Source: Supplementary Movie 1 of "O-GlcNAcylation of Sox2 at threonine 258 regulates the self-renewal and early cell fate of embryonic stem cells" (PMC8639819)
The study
The authors ask what O-GlcNAc, a single-sugar modification, does at particular residues of the transcription factor Sox2. They mutate threonine 258 to alanine so that it cannot carry the sugar, including by CRISPR/Cas9 in one allele of E14 mouse embryonic stem cells, and test self-renewal and differentiation.

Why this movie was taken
It is the control of a pair. It shows E14 cells with unmutated Sox2 under self-renewal conditions (conventional medium with serum and LIF); the companion movie shows the one-allele mutant. Cells were seeded sparsely on gelatin-coated 96-well plates and loaded on an Operetta imaging system 6 h later. Single bright-field panel, 20× magnification, no fluorescent marker. Images were taken every 1 h for 60 h; there is no printed clock or scale bar, and many file frames are repeats. The file is captioned only "Movie S1"; the supplement gives the cell line.

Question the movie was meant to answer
How do unedited embryonic stem cells proliferate under self-renewal conditions, and what shape do they take over time, for comparison with the mutant?

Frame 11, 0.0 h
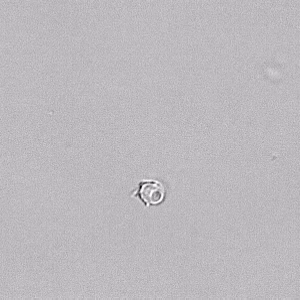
Mouse embryonic stem cells keep dividing without specialising as long as a core set of transcription factors, Sox2 with Oct4 and Nanog, keeps pluripotency genes on. LIF in the medium supports that circuit through STAT3, and serum supplies BMP-like signals that restrain neural differentiation and proteins that help cells adhere to gelatin. In other work, such cells cycle in roughly 12 to 15 h, and their daughters stay joined by E-cadherin, piling into compact domes rather than scattering as flat cells. Sox2 here can still receive O-GlcNAc at threonine 258, so this lineage sets the normal growth and shape against which the mutant will be judged; the movie reports neither Sox2 nor its sugar directly.

About 6 h after plating, the founder is an isolated, attaching cell, without neighbours to bind. Its body is still mostly rounded, but it has begun gripping the gelatin on one side, where the margin is angular and puts out a short, pointed protrusion, probably actin-driven. The round body inside the opposite edge could be a vacuole, a nucleus or a small cell lying against it; bright field cannot decide. I read this as one cell, though a tightly apposed pair is not excluded. Whether it will divide is still open.

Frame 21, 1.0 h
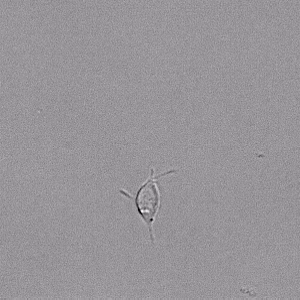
The founder has spread on the gelatin, changing within an hour from a rounded body into a spindle with thin processes reaching out from both tips and from one flank. Integrins probably bind gelatin and serum proteins such as fibronectin, while actin polymerisation pushes the membrane outward and contractile tension between the anchored tips draws the body into a lens shape. The body's softer edge contrast fits a thinner, flatter cell, though a focus shift may contribute. Some of the straight processes could instead be retraction fibres, left where the margin pulled back between frames.

A single outline now favours the one-cell reading. The round inclusion is no longer distinct, so a vacuole that shrank or moved out of focus is plausible, but a small neighbour that detached is not excluded. This shape is not evidence of differentiation: it arose too quickly, and isolated stem cells can elongate before they have neighbours to bind. No division has occurred.

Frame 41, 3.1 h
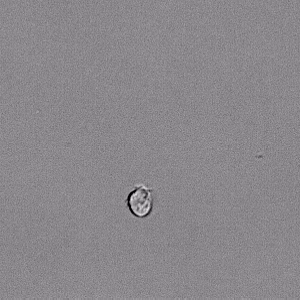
The founder has given up its spread shape and pulled itself into a compact body, showing that its first hold on the gelatin was reversible. The long processes went first: an hour after the spindle stage, only a blunt, two-lobed body with a short side spike remained. The cell then drew in to a smooth oval with a few stubs at one end. Its stronger edge contrast fits a taller, rounder cell, though focus may contribute. Probably integrin adhesions disassembled while cortical actomyosin tension overcame the remaining anchorage; the stubs may be retraction fibres or small protrusions.

Two causes remain open. Isolated stem cells often cycle between spreading and retracting, but cells entering mitosis also round up, giving the spindle room. I see no metaphase plate or clear cleavage furrow, and the earlier lobes could be uneven retraction, blebbing or even an apposed pair. Hourly frames could miss a short mitosis, so division is not established. Two separate daughters next would favour mitosis, renewed spreading a retraction cycle.

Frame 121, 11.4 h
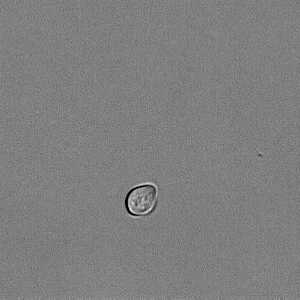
The founder has stayed a single, compact cell for eight hours, gaining size instead of dividing. This corrects the open question from 3.1 h: its rounding was probably retraction, since an ordinary mitosis would have yielded daughters long before now, yet there is still one outline with no furrow. It has not respread into a spindle either. It remains in nearly the same place, so some anchorage to the gelatin probably persists.

Small bumps appeared at changing sites on the margin until 10 h, more like transient blebs or short actin-driven protrusions than stable adhesions. Now the surface is smooth and one end tapers bluntly, perhaps a mild polarisation. From about 4.4 h the cell's outline widened gradually, which fits interphase growth before division, though flattening could contribute because bright field does not measure volume. About 17 h after plating, the absence of division probably reflects recovery from dissociation and isolation; cell-cycle stage is unknown.

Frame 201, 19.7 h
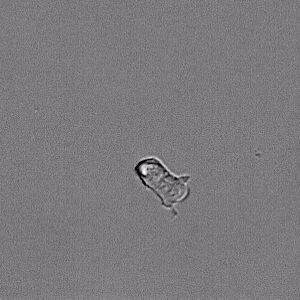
The founder resumes gripping and exploring the gelatin, then rounds up sharply, probably for its first division. It stayed compact through 14.2 h, put out an angular protrusion at 15.5 h, and by 16.9 h held a nearly straight margin between two points, as expected when cortical tension pulls the edge taut between adhesions. By 17.6 h the body tapered toward a tip and had begun to shift that way, reaching almost one body width by 18.6 h, consistent with actin-driven protrusion, new integrin attachments and contraction.

At 18.6 h the tip was gone. The cell had become a large oval without processes, with the strongest edge contrast so far and an outline about a tenth smaller than an hour before, as expected of mitotic rounding. Its outline had nearly doubled in area since 4.1 h, fitting growth through a whole interphase.

By 19.7 h the lineage has elongated along a new axis, with a thick, strongly contrasted body at one end and a flatter, spiked part at the other. The simplest reading is two joined daughters, one already re-spreading, almost 26 h after plating. I see no metaphase plate or furrow, and hourly images could skip both, so retraction followed by abrupt repolarisation of one cell is not excluded.

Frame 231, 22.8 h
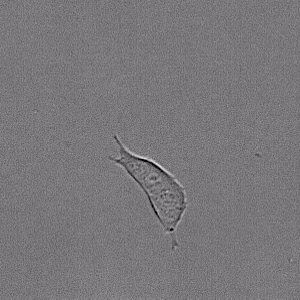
The lineage re-spreads into one long spindle, most simply two sister cells lying end to end and tightly joined. At 20.7 h a thick, rounded body still met a flatter, triangular one at a bend in the outline, with a faint boundary between them and dark spots, probably nucleoli, in each. That supports a division just before 19.7 h, although one cell with a thick and a thin end is not excluded.

The thick body had also sent out a long, straight process over gelatin not covered an hour earlier. This was more likely an exploratory, actin-driven extension than a retraction fibre, and it was gone by 21.7 h. That end then flattened and built new forked processes, while the opposite tip held nearly its place from 20.7 h, suggesting a longer-lived adhesion. A flank protrusion came and went, and the inward-curved margins now fit contractile tension between the anchored tips.

By 22.8 h the two parts share one smooth outline and the boundary is hard to see, as expected if E-cadherin holds the sisters edge to edge. Spreading so soon after rounding fits daughters regaining their grip on gelatin; this shape alone does not indicate differentiation.

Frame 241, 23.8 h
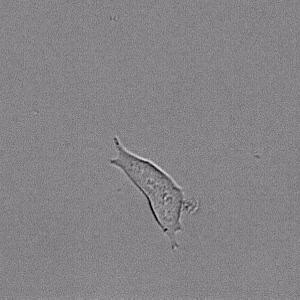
The probable pair of sisters is holding its grip on the gelatin rather than travelling. Both forked tips at one end and the thin process at the other stay almost where they were an hour ago, which supports adhesions lasting at least that long, whereas earlier protrusions were often gone by the next frame. Change is confined to the thick end: a short new foot widens its taper, and the formerly bulging flank above it is now straighter, as expected if actomyosin tension pulls the cortex between attachment points.

On that flank a small, wrinkled body has appeared. It could be an actin-rich ruffle or a cluster of blebs, but debris that drifted in and stuck is equally plausible, because the cells' edge seems to continue behind it. It is far too small and irregular to be an ordinary daughter. The coarser internal granules may be nucleoli or vesicles. The shared outline hides any border, so two joined cells remain an inference from the rounding at 18.6 h and the two-part body at 20.7 h; one elongated cell is not excluded.

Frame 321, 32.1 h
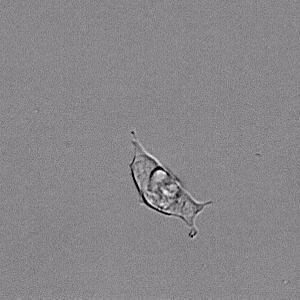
The lineage divides again, and its anchored spindle breaks up into rounded cells. Up to 29.0 h the outline widened, covering about a third more area than at 23.8 h, while its end anchors largely held and short-lived side protrusions came and went. A faint curved line inside it at 27.9 h set off the forked end, as expected of two joined sisters.

By 30.0 h the cell at that end had let go of the gelatin and become two touching round bodies, each about three-quarters as wide as the rounded founder at 18.6 h. That is close to the size expected of newborn daughters; a bleb or polar lobe is less likely. The other cell was still flat, its tip barely moved.

At 31.0 h it too had released its tip and drawn in. The cluster then showed about four joined bodies: a small cell re-spreading to a new tip, two smooth rounded lobes and a granular mass with new processes. The second sister may therefore have been dividing within about an hour of the first, although some lobes could be blebs. By 32.1 h all have closed into one compact cluster, with raised, rounded material across the middle. At least three cells are likely and four plausible.

This round comes roughly 11 h after the probable first division, near the 12 h cycle reported for such cells (PMC5543144). Staying together fits E-cadherin adhesion. The wrinkled flank body lasted about seven hours, favouring stuck debris over a ruffle.

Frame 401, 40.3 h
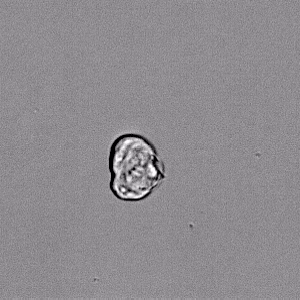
The small colony is compacting: its cells trade their hold on gelatin for contact with one another, a first step towards the domed form typical of embryonic stem cells. It shortened gradually through 34.9 h, and by 36.2 h the bodies had withdrawn from both old tips, leaving straight, thin strands that are probably retraction fibres. The colony also shifted away from the longer strand. That strand is gone at 40.3 h, but a speck remains near its former end, perhaps membrane left at an adhesion or stuck debris.

E-cadherin contacts and cortical actomyosin tension probably draw the cells together. At 37.6 h a cleft and a notch outlined about three lobes, consistent with at least three cells, though the notch alone remains clear now. The colony became about a quarter shorter but correspondingly wider, so its footprint hardly changed; the stronger edge contrast still fits taller, stacked cells. An unchanged footprint under a taller mass would mean added volume, probably interphase growth, but bright field does not measure height.

Grip was not given up entirely: a broad, thin flap arched from one end at 39.3 h and was gone an hour later, and a smaller angular flap on one flank may be a new protrusion. No new division is evident.

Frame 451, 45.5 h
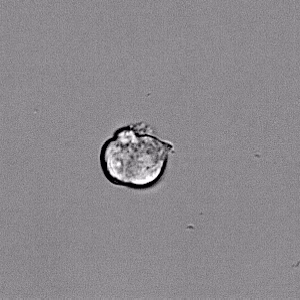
The colony loses its smooth compact form, then regains it within a few hours, but larger than before. By 41.4 h it had thrown out several smooth, clear lobes around a larger granular body, and its footprint grew by about a quarter within an hour. The lobes' granule-poor interiors fit large blebs, where pressure pushes membrane off a weakened actomyosin cortex, although some may be whole rounded cells. At 42.4 h two round bodies sat centrally among smaller blebs, and by 43.4 h mostly one bulge remained, probably because the cortex re-formed and contracted.

The footprint did not shrink back when the lobes were drawn in, so the episode was more than passing blebbing. A third round of division could explain it: it comes 11 to 12 h after the pair seen at 30.0 h, with the round bodies as possible daughters, but no furrow proves it and flattening could add area. Stress, or death of one cell, is the alternative: a granular clump clinging to the margin since 44.5 h could be shed fragments. The regained smooth outline argues against death of the whole colony. A pointed corner has held nearly still since 43.4 h, suggesting remaining anchorage. Individual cells cannot now be counted.

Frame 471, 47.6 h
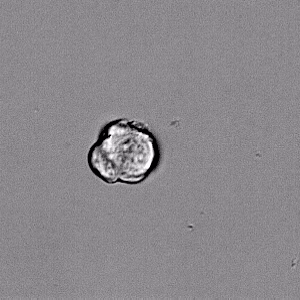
The colony stays cohesive while its cells let go of one anchorage and shift against one another. The pointed corner that had held since 43.4 h was gone by 46.6 h, when that flank had become nearly straight and a blunter corner had formed lower on it. That corner then rounded off too, and the colony moved slightly away from this side. Probably adhesions to gelatin were released while cortical tension pulled the margin in.

A cleft and an opposing notch now outline a large rounded body, a smaller one beside it and a lobe capping both, held together probably by E-cadherin. These are groupings rather than a cell count: at least three cells were likely by 32.1 h, so the large body may contain more than one. The capping lobe bulged at 46.6 h and is now broader, so it could be a bleb or a small cell. The lobes resemble those at 37.6 h and do not demonstrate a new division.

The granular clump has shrunk, and a speck now lies nearby. This favours loosely attached fragments, perhaps from a dying cell, although the clump may partly have moved over the colony.

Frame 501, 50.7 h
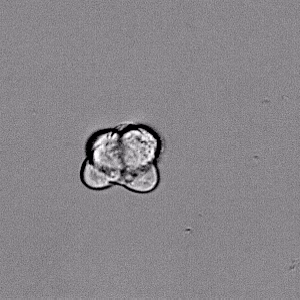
The colony has loosened its smooth, compact form again, and the boundary between its two main bodies is now plain. The large and small lobes of 47.6 h blended into one rounded mass, with only a faint internal seam through 49.7 h. By 50.7 h a deep cleft separates two similar granular bodies that remain pressed together, as expected for E-cadherin-bound cells or cell groups rounding against each other. A division could produce such a pair, but the earlier seam makes an existing contact becoming clearer equally plausible.

Within the last hour, a smooth, granule-poor lobe swelled from beneath each body. Their clear interiors and speed favour large blebs like those at 42.1 h, driven by cortical pressure, or broad protrusions onto gelatin; small daughters are possible. Four lobes therefore do not establish four cells. A thin, forked process at 49.7 h vanished within an hour, so that reach or retraction fibre was brief. The granular clump is no longer distinct, and the colony remains cohesive.

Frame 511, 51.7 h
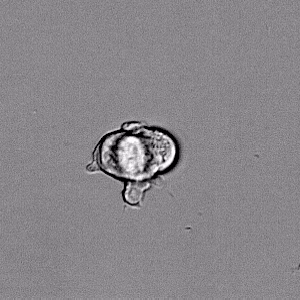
The colony closes up again within an hour and at the same time renews its grip on the gelatin. The two clear lobes of 50.7 h are gone and the deep cleft has been replaced by one smooth oval outline. Such quick disappearance favours blebs or broad protrusions pulled back by the actomyosin cortex over small daughters, although cells tucked back under the colony would look similar.

A bright oval bounded by dark bands now crosses the middle, perhaps a cell raised above its neighbours or two cells overlapping; bright field cannot separate these, and no division is evident. The granular end keeps a thick, strongly contrasted edge, so it is probably taller, while the opposite end has a thinner edge and a sheet-like flap ending in a small knob.

A blunt foot extends from one flank, with fine fibres near its tip and base. It is probably an actin-driven protrusion making new adhesions, but could be a remnant of the retracted lobes, the fibres marking former attachments. Cohesion persists without a stable dome.

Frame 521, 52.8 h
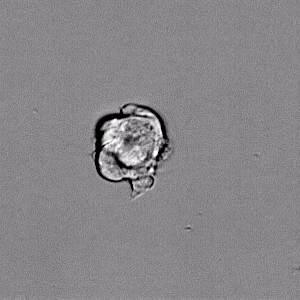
The colony's cells rearrange while staying joined, turning the smooth oval into a rounder, lobed mass within an hour. The granular end has drawn in and the opposite flank has bulged outward, so the long axis has swung round. This probably reflects cells sliding or rolling over one another as cortical tension and E-cadherin contacts rebalance, although reshaping of single cells could look the same.

A dark crescent now outlines a large granular body against a smaller lobe, and the thin flap on the far flank has widened into a clear cap, either a bleb, a protrusion or part of another cell. The crescent marks a contact but not a count, since the large body could hold several cells, and no new division is evident. The raised oval of 51.7 h is gone, so it was a passing overlap rather than a lasting dome.

The foot persists but has become angular, with a straight edge running to a pointed tip. This favours an adhesion under tension over a simple bleb. The knobbed flap has largely withdrawn. A granular clump on the retreating flank may be the earlier fragments re-exposed, or fresh blebs.

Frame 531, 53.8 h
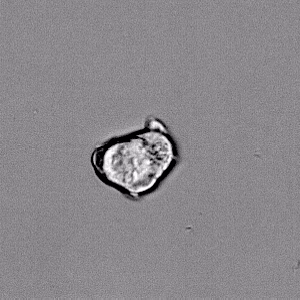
The colony has contracted again into a compact oval and shifted toward its foot, as expected if that foot was a real anchorage. The far flank and its clear cap drew in while the near edge advanced, leaving only a small nub close to where the foot's tip had been. Probably actomyosin tension pulled the cells toward and partly over this adhesion, which supports the 52.8 h reading; simple withdrawal of the foot during rounding is the alternative.

The smaller footprint and thicker, darker margin fit a taller mass, though focus may contribute. The crescent between the large and small bodies is gone, and only a short notch hints at a contact, so cells cannot be counted and no division is evident. A small clear lobe near the former cap and a thin crescent at the opposite end are probably blebs or incompletely retracted margins.

Coarse dark granules now lie within the outline where the granular clump sat, so the colony may have moved over or under those fragments.

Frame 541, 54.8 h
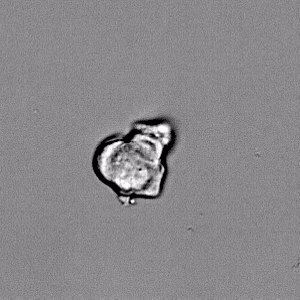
The colony has lost its compact oval again and reopened its internal contacts while staying in one piece. A large rounded body now sits against a smaller lobe, separated by a curved seam and a deep notch that matches the short one at 53.8 h. This is probably an existing E-cadherin contact showing again between cells or groups of cells, so it gives no count; a recent division is possible, but no furrow shows it.

A knobbly mass now sits beyond the smaller lobe, where only a small clear lobe had been. The coarse granules inside the neighbouring margin are gone, so the earlier fragments may have been pushed back out, perhaps remains of a dying cell. A fresh cluster of blebs would look similar, and its blurred outer edge suggests it sits higher.

The far flank from this mass has put out a thin, straight-edged corner, probably a new protrusion under tension. The nub beside it persists as a small fibrous, beaded foot, supporting continued anchorage there.

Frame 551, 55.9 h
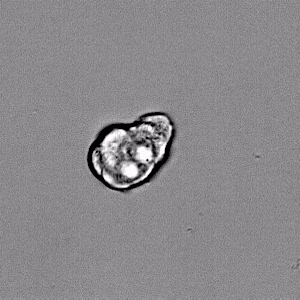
The colony closes up again, letting go of its foot and drawing its cells into one pear-shaped mass. The beaded foot and the thin corner beside it are both gone, so an anchorage that had lasted at least three hours was released, probably as adhesions disassembled and cortical tension pulled the margin in. The thick, dark edge fits a taller mass, though focus may contribute.

Two intensely bright round spots now lie side by side where the large body was nearly uniform. Rounded cells raised above their neighbours could focus light this way, and such a pair could be newborn daughters; overlying blebs or vacuoles are equally possible, and without a furrow or chromosomes division is unproven.

The knobbly mass has become a smoother lobe with a clear rim, continuous with the colony. This favours blebs resolving into a protrusion over the shed fragments I suggested at 54.8 h, although granules at its base could still be fragments. A thin clear lobe at the opposite end is probably another bleb.

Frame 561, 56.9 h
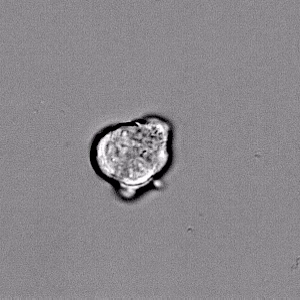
The colony has rounded up into its smoothest form of recent hours, with internal boundaries almost erased, while covering about a tenth more area than an hour ago. The lobe at the granular end has been drawn mostly into the mass, leaving a low clear cap, and the thin lobe opposite is no longer distinct. Probably E-cadherin contacts broadened while cortical tension rounded the whole group. The thick, dark margin fits a tall mass, and a larger footprint without thinning would fit growth, but earlier compact forms reopened within hours, so this is not yet a stable dome.

The two bright spots vanished within the hour. Short-lived blebs, vacuoles or raised surfaces that focused light would do this, but so could daughters settling back among their neighbours: the pair of 30.0 h also lost its paired outlines by the next image. Those bodies had thick dark rims and these spots did not, so division stays unproven. Cells cannot be counted.

Beyond a sharp, curved rim on one flank, a clear lobe and a small bead have newly appeared, with an inward-curving edge between them. They may be blebs, or a thin protrusion starting a new hold under the rounded mass. Coarse granules persist at the other lobe's base, so retained vesicles or engulfed fragments remain possible.

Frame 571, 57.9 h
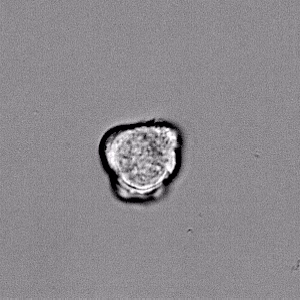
The colony stays compact while spreading a thin skirt beneath one flank. The clear lobe and separate bead of 56.9 h are now linked by a continuous flap with a nearly straight outer edge between two blunt corners, as expected if membrane under tension is held at two attachment points. This favours the starting-hold reading over separate blebs, which would more likely have rounded off or withdrawn. Actin-driven protrusion probably filled the gap, though part of a flatter cell exposed beneath the mass would look similar.

The rounded body has shifted sideways and slightly over the flap, whose outer edge barely moved, consistent with a mass resettling over an anchored base. The cap at the granular end has merged further into it, and its coarse granules are less distinct, perhaps moved out of focus. A thin margin outside the round body on the opposite flank may be another cell edge or a low protrusion. No cleft or division is visible, and tight cohesion still prevents a cell count.

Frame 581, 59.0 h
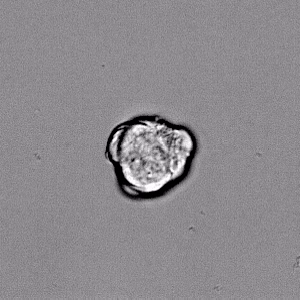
The colony stays cohesive but reshapes again, its rounded body settling over one anchorage while its margins bulge elsewhere. The body's edge has moved across most of the skirt, leaving only a clear sliver at one corner; the other corner has been withdrawn or covered. That hold was therefore shorter-lived or more yielding than the taut flap at 57.9 h suggested. Cortical tension probably drew the mass over it.

The granular end has swollen outward into a broad lobe, and its coarse granules are distinct again, so they had been hidden or out of focus rather than lost. On the opposite flank, the thin margin has widened into a clear lobe set off by a dark crescent: a bleb, a low protrusion or part of a neighbouring cell exposed as the mass shifted away.

No furrow or separated daughters appear. About 65 h after plating, visible rounding supports divisions near 19 h and 30 h only, yet the footprint is now more than half again as large as at 47.6 h. Later divisions are therefore probably hidden in this thick, changeable cluster, and its cell number is unknown.

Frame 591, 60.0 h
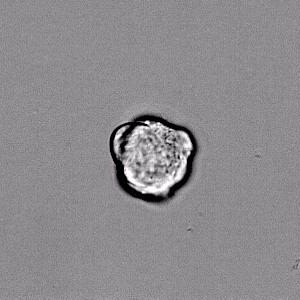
The colony ends the movie as a compact, cohesive mass. Its round body has nearly covered the last clear sliver of the skirt, continuing the resettling seen at 59.0 h, while the granular lobe largely holds its place. The opposite clear lobe has become rounder, its frayed outer edge is smooth, and its thin rim now crosses part of the main body, so it lies at another height. Having been traceable since 57.9 h, it more likely belongs to an overlapping cell than to one ordinary bleb, which usually lasts minutes, though hourly frames could catch successive blebs. A small new notch in the lower margin is too slight to call a furrow.

About 66 h after plating, the colony covers nearly five times the area of the rounded founder just before its probable first division at 18.6 h. With a thick edge suggesting height as well, this implies several rounds of growth and probably division, most of them hidden, rather than slow growth; cells still cannot be counted, and one colony cannot define the control line's rate. Stem cells on gelatin in another pluripotency medium also form colonies a few cells thick (PMC8349555). Cohesion and rounding fit self-renewal but do not prove pluripotency.

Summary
Sox2, Oct4 and Nanog, supported by LIF and serum, keep embryonic stem cells dividing without specialising. Integrin grip, cortical actomyosin tension and E-cadherin contacts probably set their shape. None of these molecules is imaged here.

The founder spread by 1.0 h, retracted by 3.1 h and stayed compact while its outline widened to about 14 h. It explored the gelatin, then rounded up sharply at 18.6 h and reappeared as a two-part body at 19.7–20.7 h, probably its first division. The sisters spread into one anchored spindle until 29.0 h. At 30.0 h one became two touching round bodies, the best-supported division, and by 31.0 h the other had also let go, perhaps dividing too. The cells drew together by 36.2–40.3 h. At 41.4 h the cluster burst into lobes and its footprint grew by about a quarter, which it kept. It then repeatedly opened, sent out brief feet and closed again, and was a cohesive, thick-edged mass at 60.0 h.

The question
Partly. Shape is answered fairly well for this one colony: a rounded single cell (0.0 h), a spread spindle of probably two cells (22.8 h), then a tight cluster whose margin keeps changing (47.6, 54.8 h) and ends as a compact, lobed mass (60.0 h). This fits colony formation under self-renewal conditions, but shape does not prove pluripotency, and bright field does not establish a dome.

Proliferation is less clear, but the timing is suggestive. The probable first division came about 25 h after plating, the next about 11 h later, and the outburst at 41.4 h another 11 to 12 h on, close to the 12 h cycle reported for such cells (PMC5543144). The final mass is nearly three times as wide as the founder and covers nearly five times the area of the rounded founder at 18.6 h. Overlapping cells prevent a count, so no doubling time can be given.

In the companion movie the mutant colony spreads into a flat sheet with many visible nuclei, about four times this colony's footprint at 45.5 h. It starts from a larger clump, and flat and piled colonies cannot be compared by area, so one colony of each cannot show an effect of the mutation.

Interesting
1. Colony size outgrew the visible divisions. Most divisions may occur unseen within the cluster, between hourly frames, and the early rounds may be nearly synchronous. I am fairly confident that size increased, but not of the cell number. An H2B reporter, a membrane label and confocal stacks every 5–10 minutes would count cells and time mitoses.

2. Compaction was reversible, with holds on gelatin lasting from under an hour to several hours. This could reflect competition between cell–cell adhesion and matrix grip. The shape cycling is clear; the mechanism is a guess. Imaging E-cadherin, paxillin and F-actin, then partly inhibiting ROCK or blocking integrins or E-cadherin, would test it.

3. Clear lobes and a granular clump came and went after 41 h. They could be blebbing around mitosis, protrusions, or shed fragments of a dying cell later covered by neighbours. The lasting rise in footprint at 41.4 h leans toward mitosis, but my confidence in any one is low. Faster imaging with H2B, annexin V and a caspase-3 reporter would separate them.

